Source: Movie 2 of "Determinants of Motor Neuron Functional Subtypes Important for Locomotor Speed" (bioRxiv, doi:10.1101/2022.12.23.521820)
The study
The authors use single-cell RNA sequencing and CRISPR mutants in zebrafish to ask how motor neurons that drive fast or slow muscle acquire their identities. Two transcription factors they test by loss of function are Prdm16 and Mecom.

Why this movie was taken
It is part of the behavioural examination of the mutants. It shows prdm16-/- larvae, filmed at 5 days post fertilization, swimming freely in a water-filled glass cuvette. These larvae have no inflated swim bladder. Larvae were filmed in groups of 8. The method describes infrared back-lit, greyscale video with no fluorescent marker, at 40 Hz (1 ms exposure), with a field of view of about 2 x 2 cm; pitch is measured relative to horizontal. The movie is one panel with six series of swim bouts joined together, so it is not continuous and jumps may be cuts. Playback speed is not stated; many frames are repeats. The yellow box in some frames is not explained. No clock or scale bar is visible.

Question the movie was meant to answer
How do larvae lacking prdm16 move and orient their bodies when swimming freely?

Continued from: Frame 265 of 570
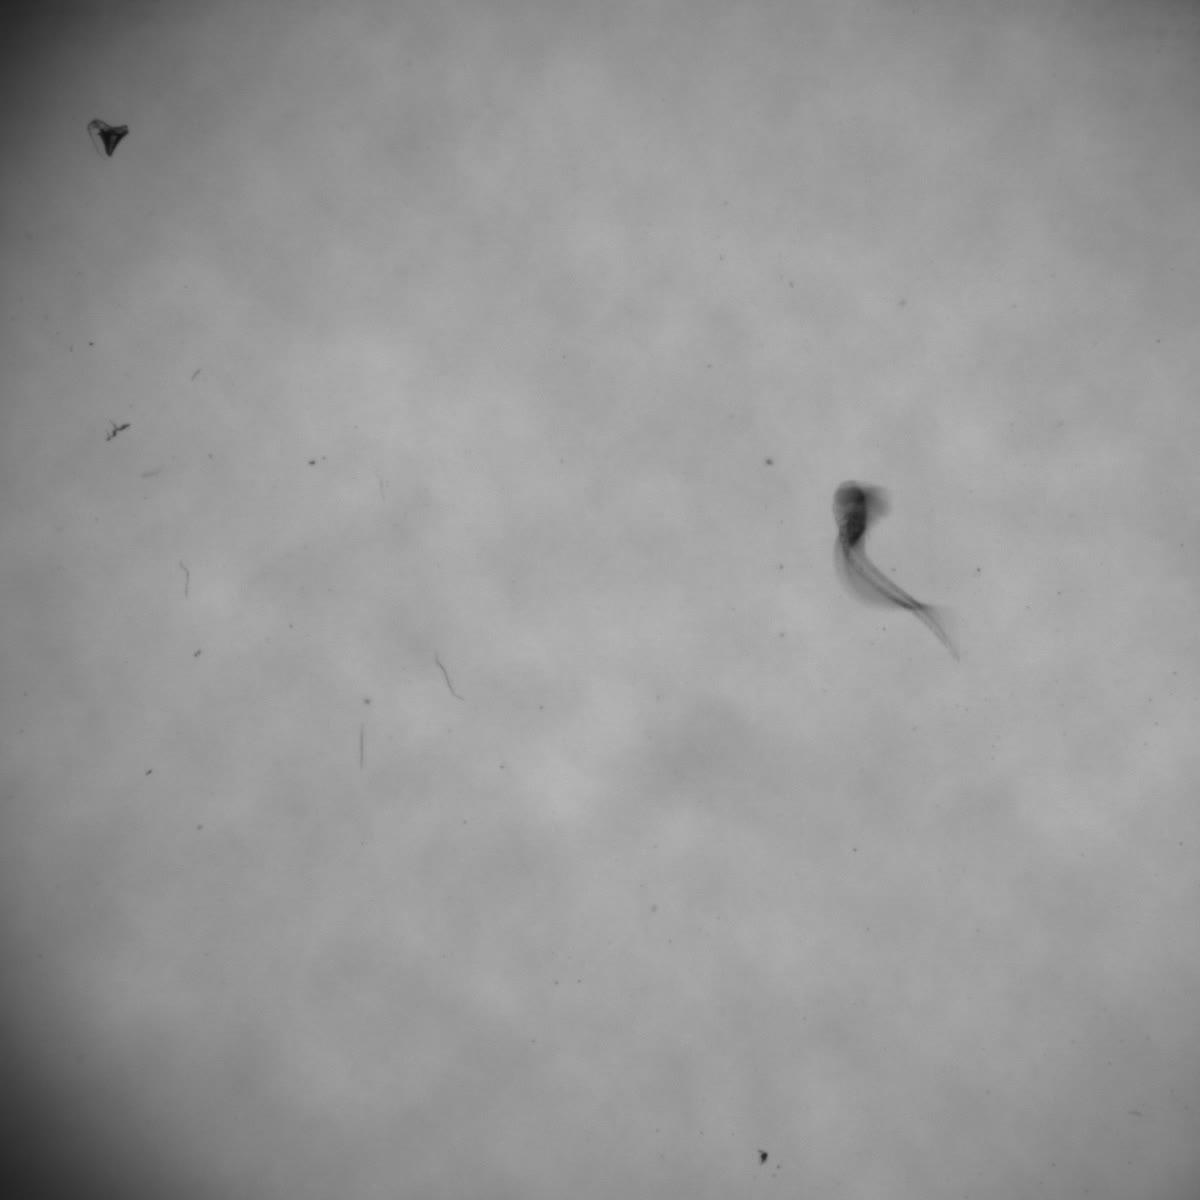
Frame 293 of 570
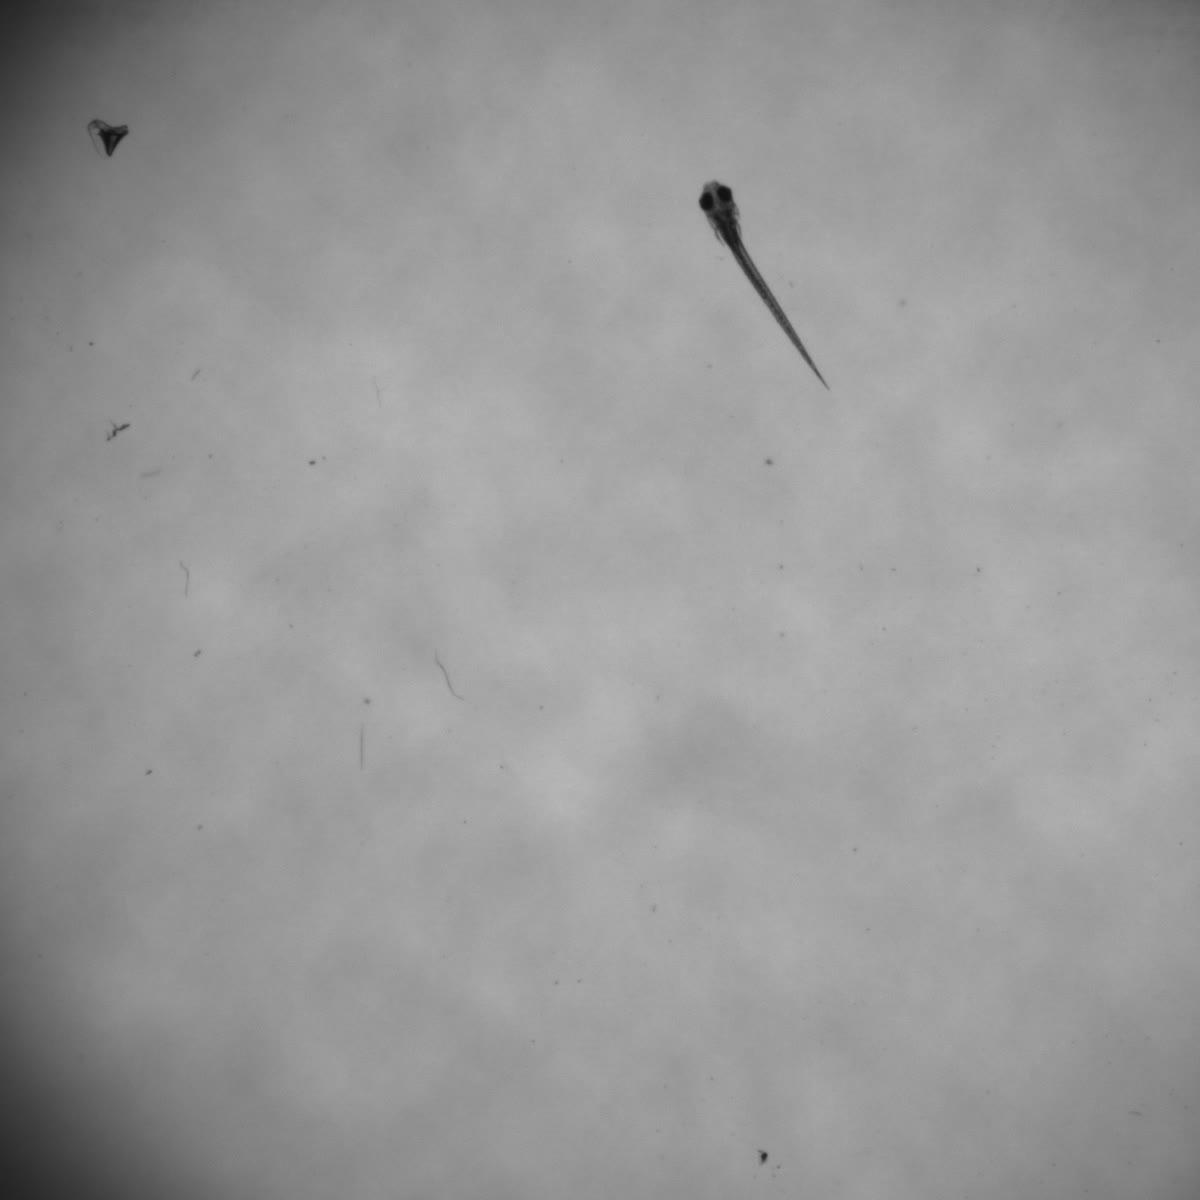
The mutant uses swim bouts to climb and sinks between them. The deep bend, which recruited front trunk muscle, launches a strong S-shaped bout that lifts it more than a body length, leaving it nearly straight and about 75° nose-up. It slips back about a fifth of a body length, climbs by nearly half, slips a fifth again, climbs by another half, and finally drops by about 0.4. In each climb the trunk forms an S with a hooked, blurred tail tip. Such opposite bends fit alternating left-right motor neuron activity travelling tailward.

During all three sinking phases the pitch eases, each time by about 8–10°, to near 67°, 61° and 59°, again fitting passive nose-down rotation between bouts; the two later bouts raise it again. Both eyes stay side by side throughout, so roll is not righted. Without Prdm16, thrust is enough to gain height despite the uninflated bladder; whether the steep posture is compensation for sinking or faulty balance remains unresolved.

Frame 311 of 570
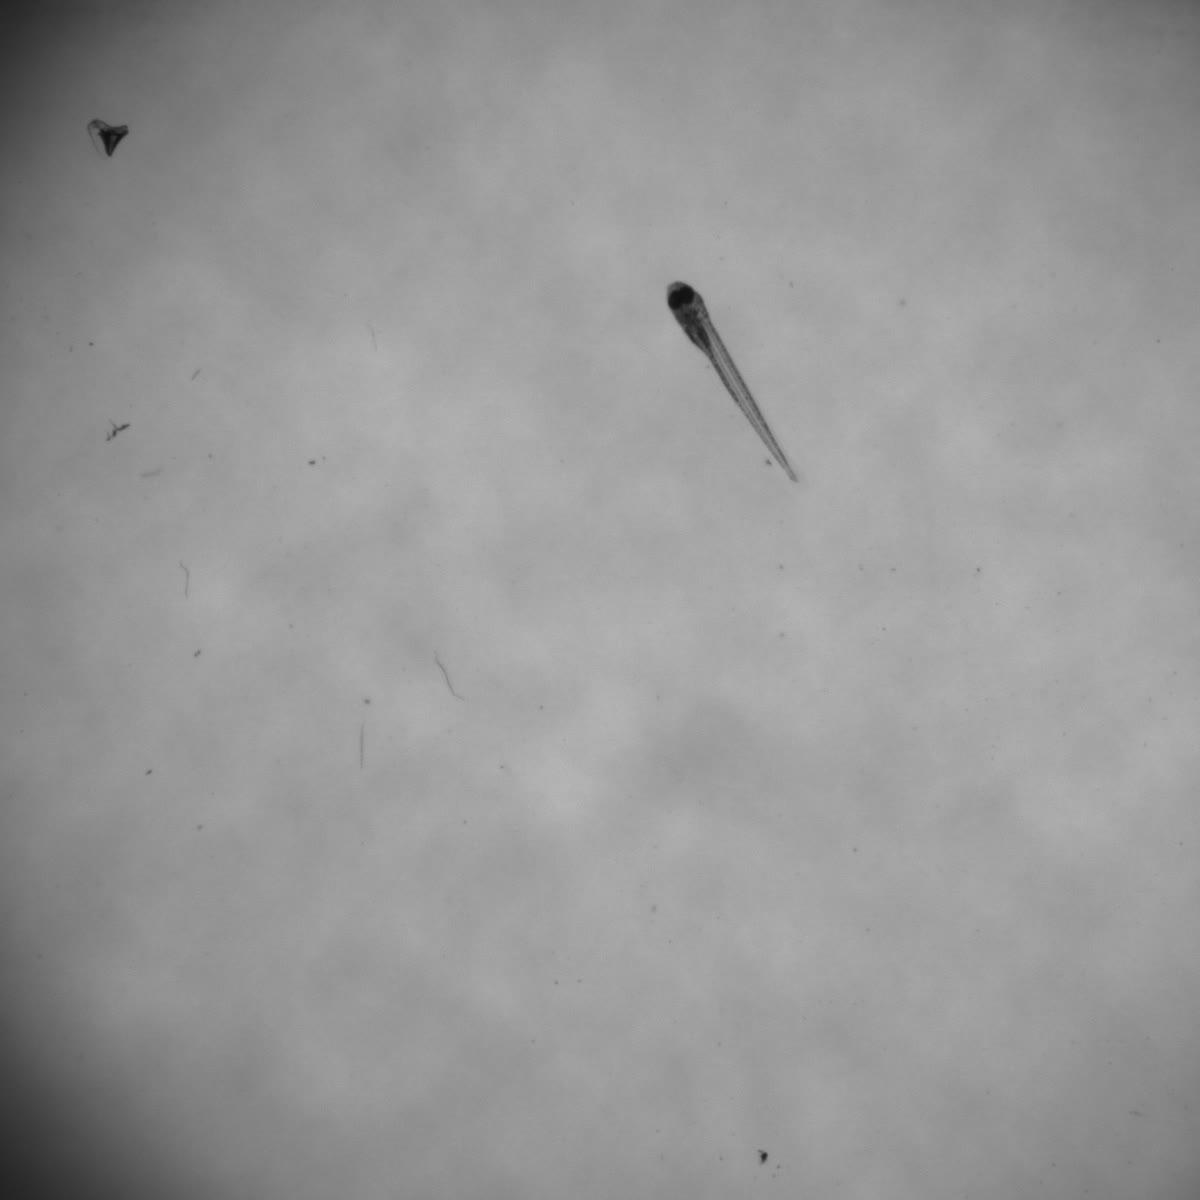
The mutant fires two weak bouts that briefly regain height, then sinks again after each. In both, the caudal half of the trunk curves and the larva moves headward and upward by nearly a fifth of a body length. The falls between them outweigh these gains, so it ends over 0.4 body lengths lower, as expected without bladder gas.

Pitch stands near 62° after the first bout, eases to about 55° during the longer fall, then returns to about 60° with the second. In wild-type larvae, nose-up rotation during bouts offsets passive nose-down rotation between them; the mutant shows a similar cycle, but around a much steeper posture.

Roll also changes: in the second bout the eyes come to overlap and the belly lies on the lower side. My last note's unrighted roll was therefore temporary. Vestibular righting is possible, but bout torque could also contribute. Steep pitch persists despite this improved roll, so the two can be separated.

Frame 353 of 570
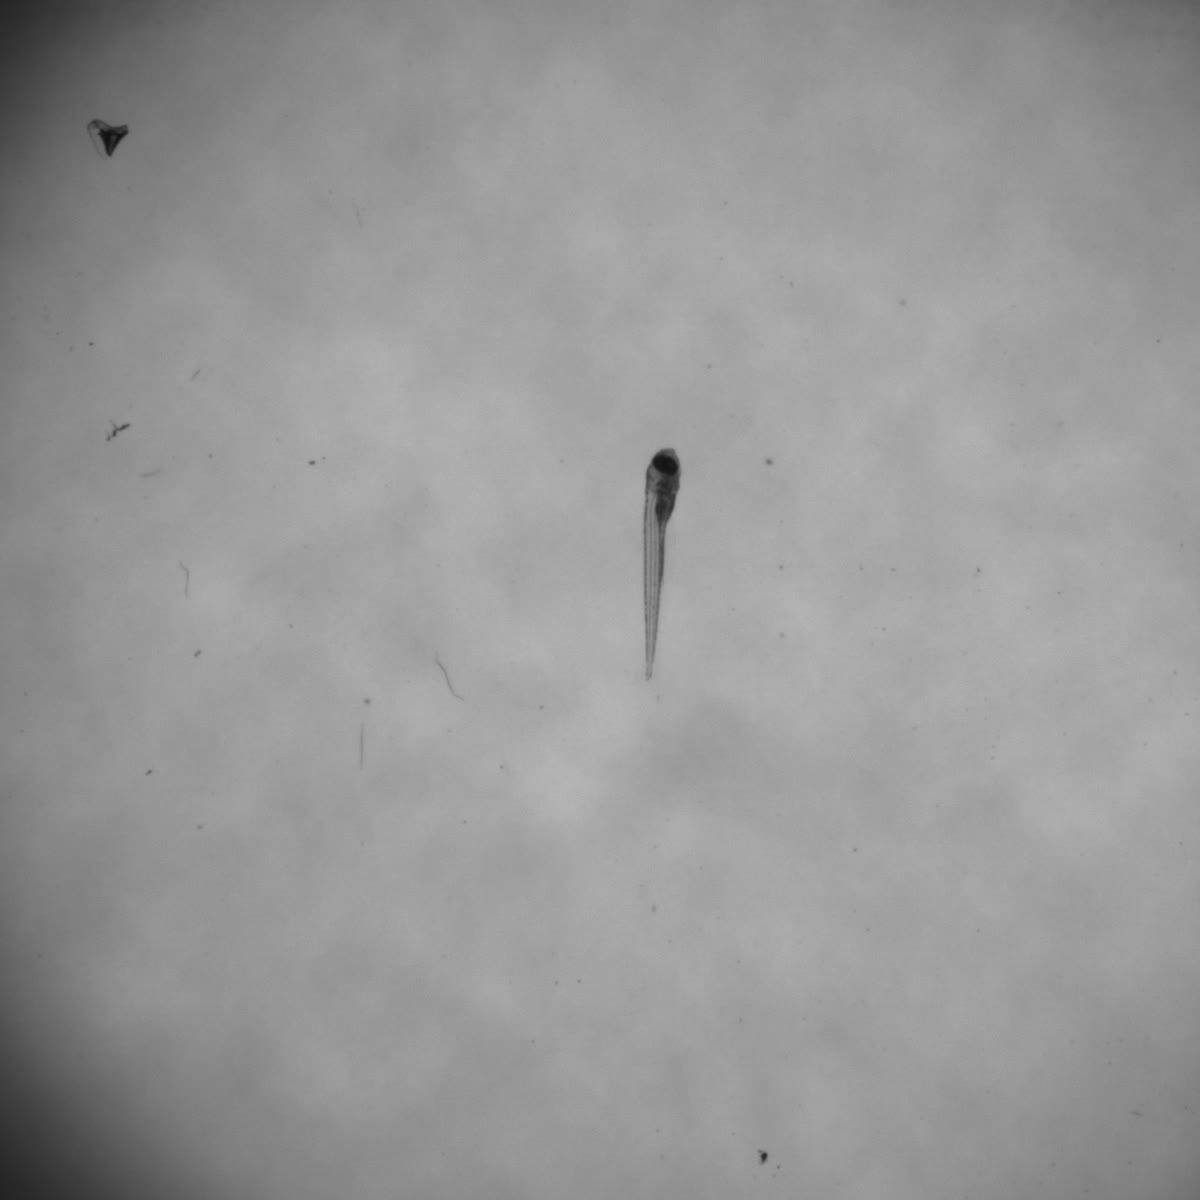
The mutant follows one weak bout with a vigorous climb that turns it almost vertical, then sinks tail-first with its trunk straight. It first drops about a third of a body length; its caudal trunk then curves and it regains about a fifth. After another drop it bends its whole trunk and beats through several S-shapes, climbing about 0.9 body lengths. The tail tip flicks to alternate sides, fitting left-right motor neuron activity travelling tailward.

During the climb both eyes come into view, and afterwards the belly faces the opposite way from before, so the larva also turned about its long axis, probably through unequal bends. Its nose tips only about 5° to that new side. The larva is therefore not inverted.

It then loses over a body length, as expected without bladder gas, ending lower than it began. Pitch stays near 85°, unlike the earlier nose-down easing. Passive torque from the heavy head should be smallest near vertical, so this need not mean active holding. The posture gives no sign of recovery toward horizontal.

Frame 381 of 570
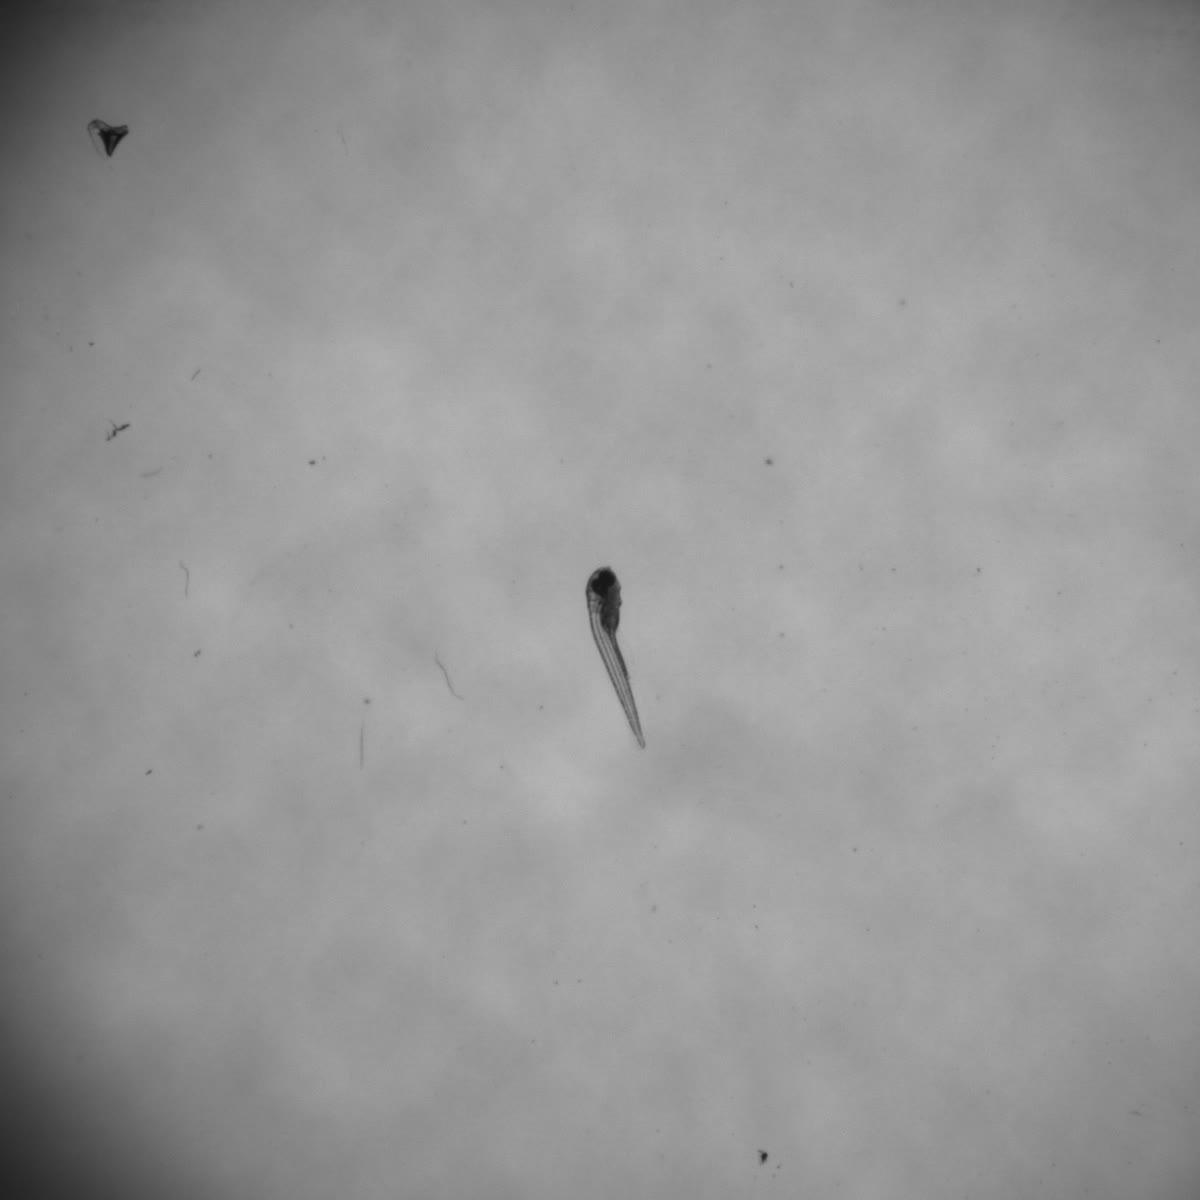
The mutant's nose goes past vertical during a weak bout, and steep posture then gives way to partial inversion. It first sinks about half a body length with its trunk straight and almost vertical. A flick of the tail tip then lifts it by about a fifth, and across this bout the nose moves from about 4° on its belly side of vertical to 3° on its back side. The crossing therefore probably came from the bout's own torque, since head weight alone should have tipped it toward the belly.

After the beat it sinks at only about a third of its earlier rate, and the tilt grows to about 15° toward its back, leaving the belly on the upper side. Once past vertical, weight and drag could continue the tilt. Apparent length shrinks by about a fifth and a bend forms behind the head, so it probably also turns partly out of the plane of view, which would expose more body to the flow and slow the fall. A second small bout then lifts it slightly. Poor balance becomes likelier, but missing buoyancy still confounds this.

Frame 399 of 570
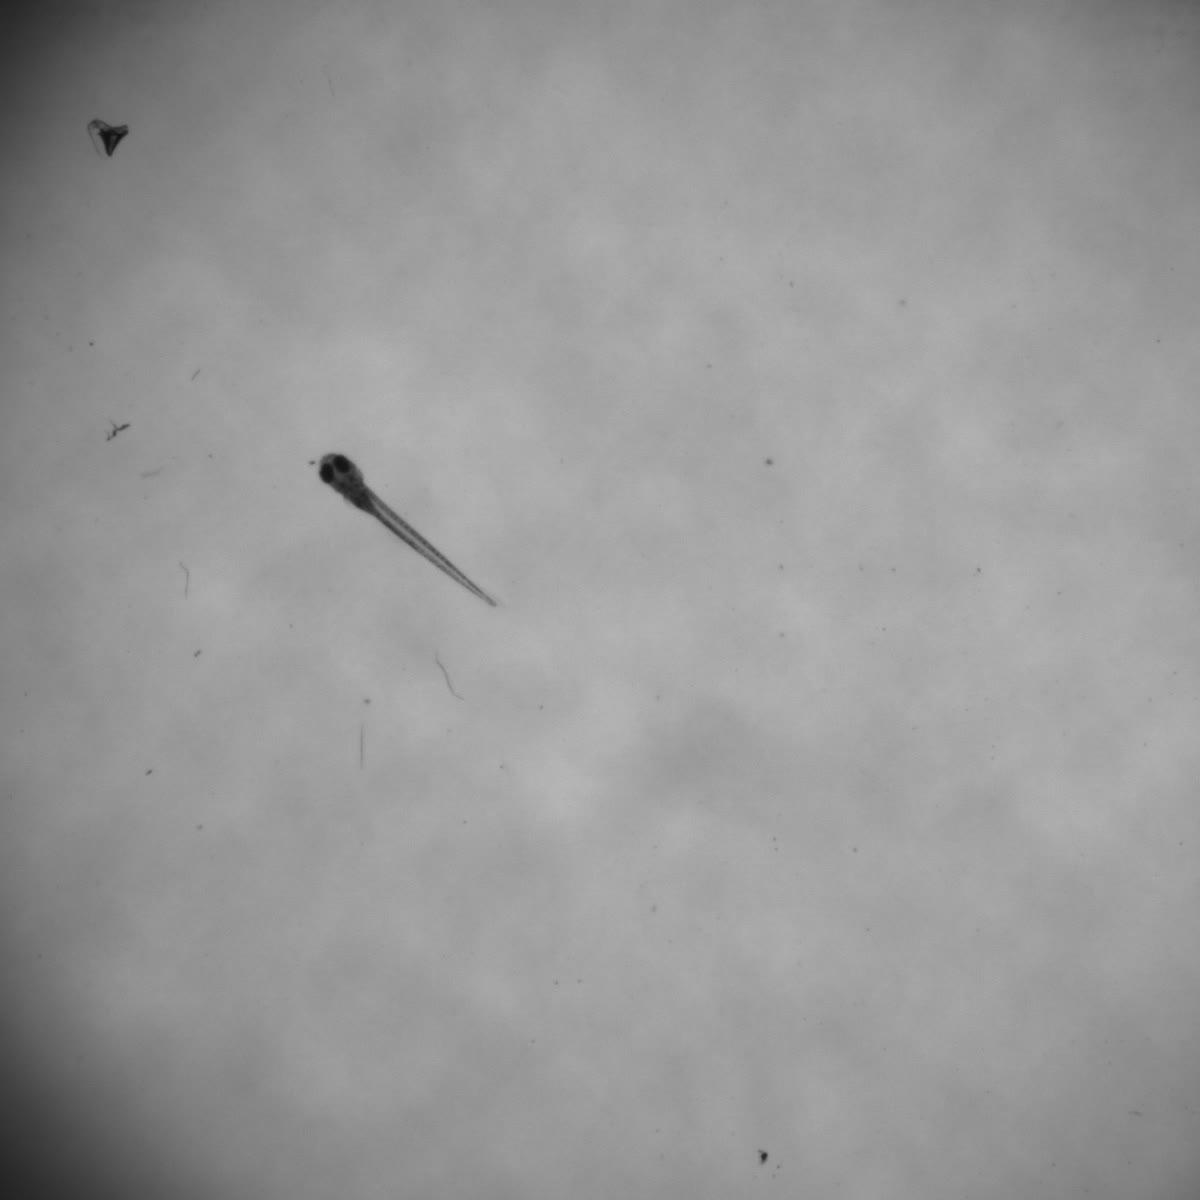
The mutant stops sinking and swims headward and upward, while its partial inversion turns into a side-lying posture. It dips slightly, then fires at least four bouts separated by straight-bodied pauses, travelling just over one body length sideways and half a body length up. The last bouts carry it furthest and show deep tail hooks and S-bends, fitting alternating left-right motor neuron activity travelling tailward. It sinks a little in each pause.

The eyes, overlapping at first, soon sit side by side, so the larva rolls until its back or belly faces the camera. Pitch then falls from about 77° to 40° nose-up, dropping both in the bouts and in the pauses. In this pose, sideways trunk bends can change pitch, so the drop probably reflects turning torque and passive nose-down drift at least as much as vestibular righting. Apparent length recovers, supporting the earlier out-of-plane turn. Without Prdm16, thrust still gains height despite missing bladder gas, but roll remains uncorrected.

